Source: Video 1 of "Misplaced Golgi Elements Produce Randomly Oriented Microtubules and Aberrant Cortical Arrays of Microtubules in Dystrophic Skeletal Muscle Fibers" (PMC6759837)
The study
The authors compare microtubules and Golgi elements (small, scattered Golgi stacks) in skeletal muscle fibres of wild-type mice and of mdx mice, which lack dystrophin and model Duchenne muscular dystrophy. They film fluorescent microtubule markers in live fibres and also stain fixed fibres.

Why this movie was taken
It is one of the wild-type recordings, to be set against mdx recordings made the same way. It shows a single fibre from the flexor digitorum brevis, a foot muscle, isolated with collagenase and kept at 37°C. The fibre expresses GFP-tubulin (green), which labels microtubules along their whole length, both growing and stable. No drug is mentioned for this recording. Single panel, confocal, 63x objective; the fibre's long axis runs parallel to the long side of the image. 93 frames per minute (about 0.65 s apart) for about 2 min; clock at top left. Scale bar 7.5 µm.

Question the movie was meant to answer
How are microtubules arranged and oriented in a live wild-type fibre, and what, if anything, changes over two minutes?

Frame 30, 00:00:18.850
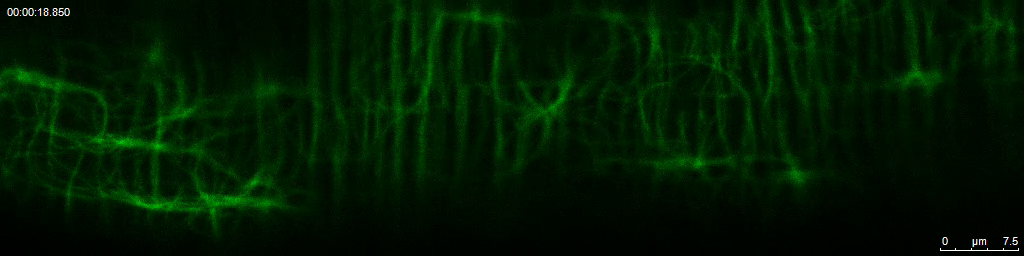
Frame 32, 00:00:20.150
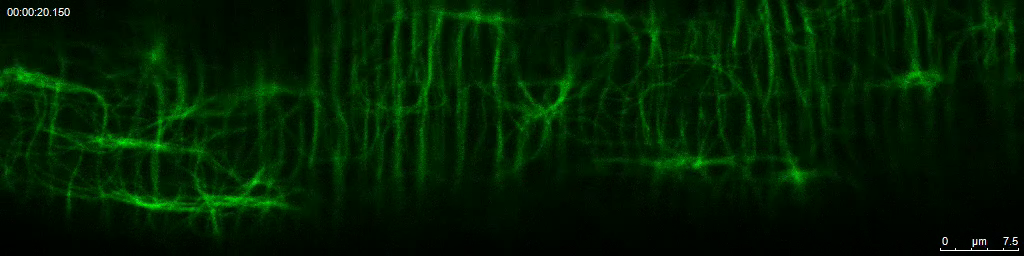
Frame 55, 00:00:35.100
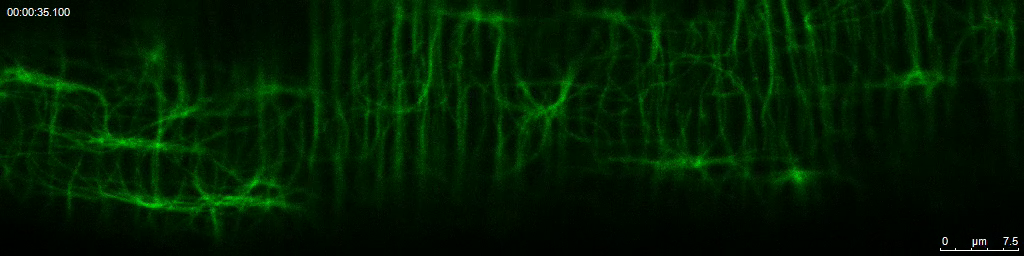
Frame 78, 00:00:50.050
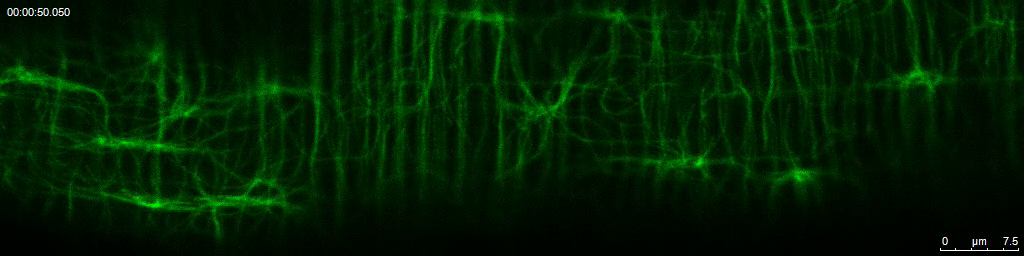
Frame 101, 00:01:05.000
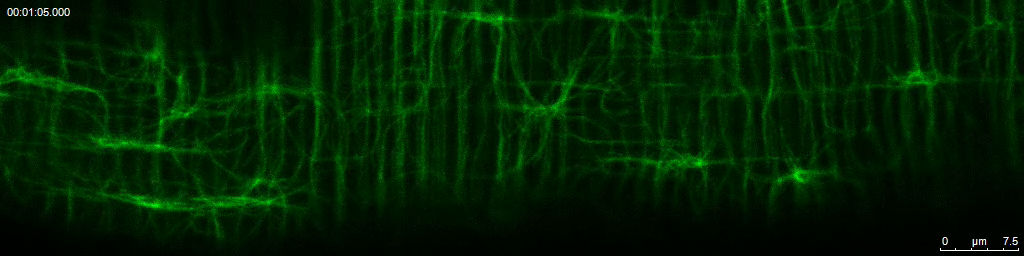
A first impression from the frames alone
A vacated microtubule track is reused about 40 s after its microtubule was lost. Seen, with tracking from the notes: a transverse microtubule shortens by about 3.6 µm between 17 and 25 s. From about 66 s a new end advances along the same line at about 6 µm per minute and covers nearly 4 µm. Arms inside the oval also regrow along their old lines. Inference: the path is remembered by something other than the microtubule itself, such as sarcomeric structures, membrane tubules, desmin or a remaining dim microtubule. A stationary lattice with turning-over members is known from earlier work; the delay between loss and reuse is what makes this case useful for separating a guide from simple rescue.

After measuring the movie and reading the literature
Muscle microtubule regrows only partly along old track
In a live mouse muscle fibre a microtubule shrinks and new growth later starts where it stopped, follows the old line for about 1.5 µm and then runs 0.3-0.4 µm to one side, so ordinary regrowth from the same place is enough and a remembered track is not shown.

Transverse microtubules in a muscle fibre grow from scattered Golgi-element foci. The first reader saw one disappear and another arrive on the same line some 40 s later, and inferred that something other than the microtubule remembers the path. What that inference needs, an empty track refilled along its length on the same line, was not met in any of ten loss-and-return episodes I measured.

The event itself is real. It lies to the right of the oval, above a bright star-like focus. After correcting sideways drift, one end retreats about 3.5 µm in about 8 s, and from 56 s a new end advances 4.6 µm at 5.8 µm per minute. Vacancy lasts 34 s near the base and 77 s at the far end.

The same-line claim is half true. Near the base old and new lines agree within 0.06 µm; after about 1.5 µm the new microtubule runs 0.3-0.4 µm to the side. Nor was the track plainly vacant: about half of the old contrast remains in the upper part, just where the new microtubule leaves it, and the base is filled until about frame 100 by a stump and a neighbour from the same focus. Retraction stops and growth restarts at the same point.

Regrowth from the stump, or from the same focus at the same angle, explains this, because a stiff polymer follows its predecessor at first and then wanders. That is inference: stump and neighbour cannot be separated, and the growing piece later shows no link to the focus, perhaps because focus drifted. Offsets also grow away from the stump in two more episodes, one of them in wild-type Video 2.

Some evidence points the other way. In two of ten episodes a stretch of about 1 µm really emptied and was refilled within 0.03 µm; one of these, at the oval's right edge, does not simply drift with distance. Regain is also commoner on vacated pixels than beside them, but equally so without dystrophin and only in tiny patches. A guide is thus not excluded for short stretches near the stump; it is not shown, and no sarcomere or membrane marker was imaged.

The source paper already plots regrowth along one line from a common origin (Fig. 2, kymograph 1), and heart-cell work describes retreat to, and rescue at, Z-disks. What remains new is only the delay and offset of a few events. A decision would need many unbiased events, a random-path model starting at the stump, and a co-imaged Z-line, membrane or desmin marker.

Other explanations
1. Growth along a residual dim microtubule or bundle member. For: in most measured rows 0.3-0.9 of the signal remains in the gap; paper says microtubules grow along one another. Against: in the featured event the overlap is best where residual is least, and the new end leaves the residual line where it is strongest. ~0.12.
2. Non-microtubule guide. For: x≈765, <=0.03 µm in four near-empty rows; regain commoner on vacated lines than 3-8 px beside (main 0.063 vs 0.004-0.011); median spacing of lines is 17 px, so overlap near the base is not random placement in the field. Against: featured path diverges by 0.3-0.4 µm; 0 of 10 whole-track reuse; the excess is also present in mdx (Video 5 0.091 vs 0.008-0.010, Video 3 0.046 vs 0.002-0.005), so it is not dystrophin-specific; no regained patch reached 12 px, so threshold flicker, focus wobble and shared bases can make it. No marker. ~0.12.
3. Focus or display artefact. For: real focus drift. Against: sharp diagonal end edges while the adjacent line at x≈765 stays. ~0.05.
4. Released fragment treadmilling or sliding, a variant of the growth phase. For: no basal link after frame 105 and lower end dims at frames 118-130. Against: overlaps the late focus loss; cannot be told.

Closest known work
Nearest: PMC6759837 (source, opened): repetitive growth along a WT line from a common origin, plotted as kymograph 1; it gives no vacancy time and no old-versus-new offset, and those numbers for single events are all that is left as new. PMC9633452 (opened, keyword passages): adult cardiomyocyte EB3 'tracks' made of many growth and shrinkage runs; microtubules tend to shrink to a previous Z-disk where rescue is likelier, and desmin stabilises them; same retreat and rescue on one track; differs in cell type, mainly longitudinal microtubules and marker. PMC3260198 (abstract only, not opened): lattice islands promote rescue in vitro. Oddoux et al. 2013 (stationary muscle lattice) not found by search; the id tried was an unrelated paper, so known only through the source's summary.

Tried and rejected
Search between left star and oval: no matching event; candidate at x≈650-662, y≈22-60 stays filled. Occupancy statistic without lateral control gave 7-63-fold ratios; with controls an excess remains but no patch reached 12 px, so not used as evidence. In my first draft I named Video 2 x≈160 and x≈312 as repeats from kymographs; fitting did not support that. Oval arm x≈703 not fittable. No random-path simulation; the spacing of neighbouring lines is only a loose reference and does not model growth from a fixed base. Episodes were picked by eye, not by an unbiased detector.

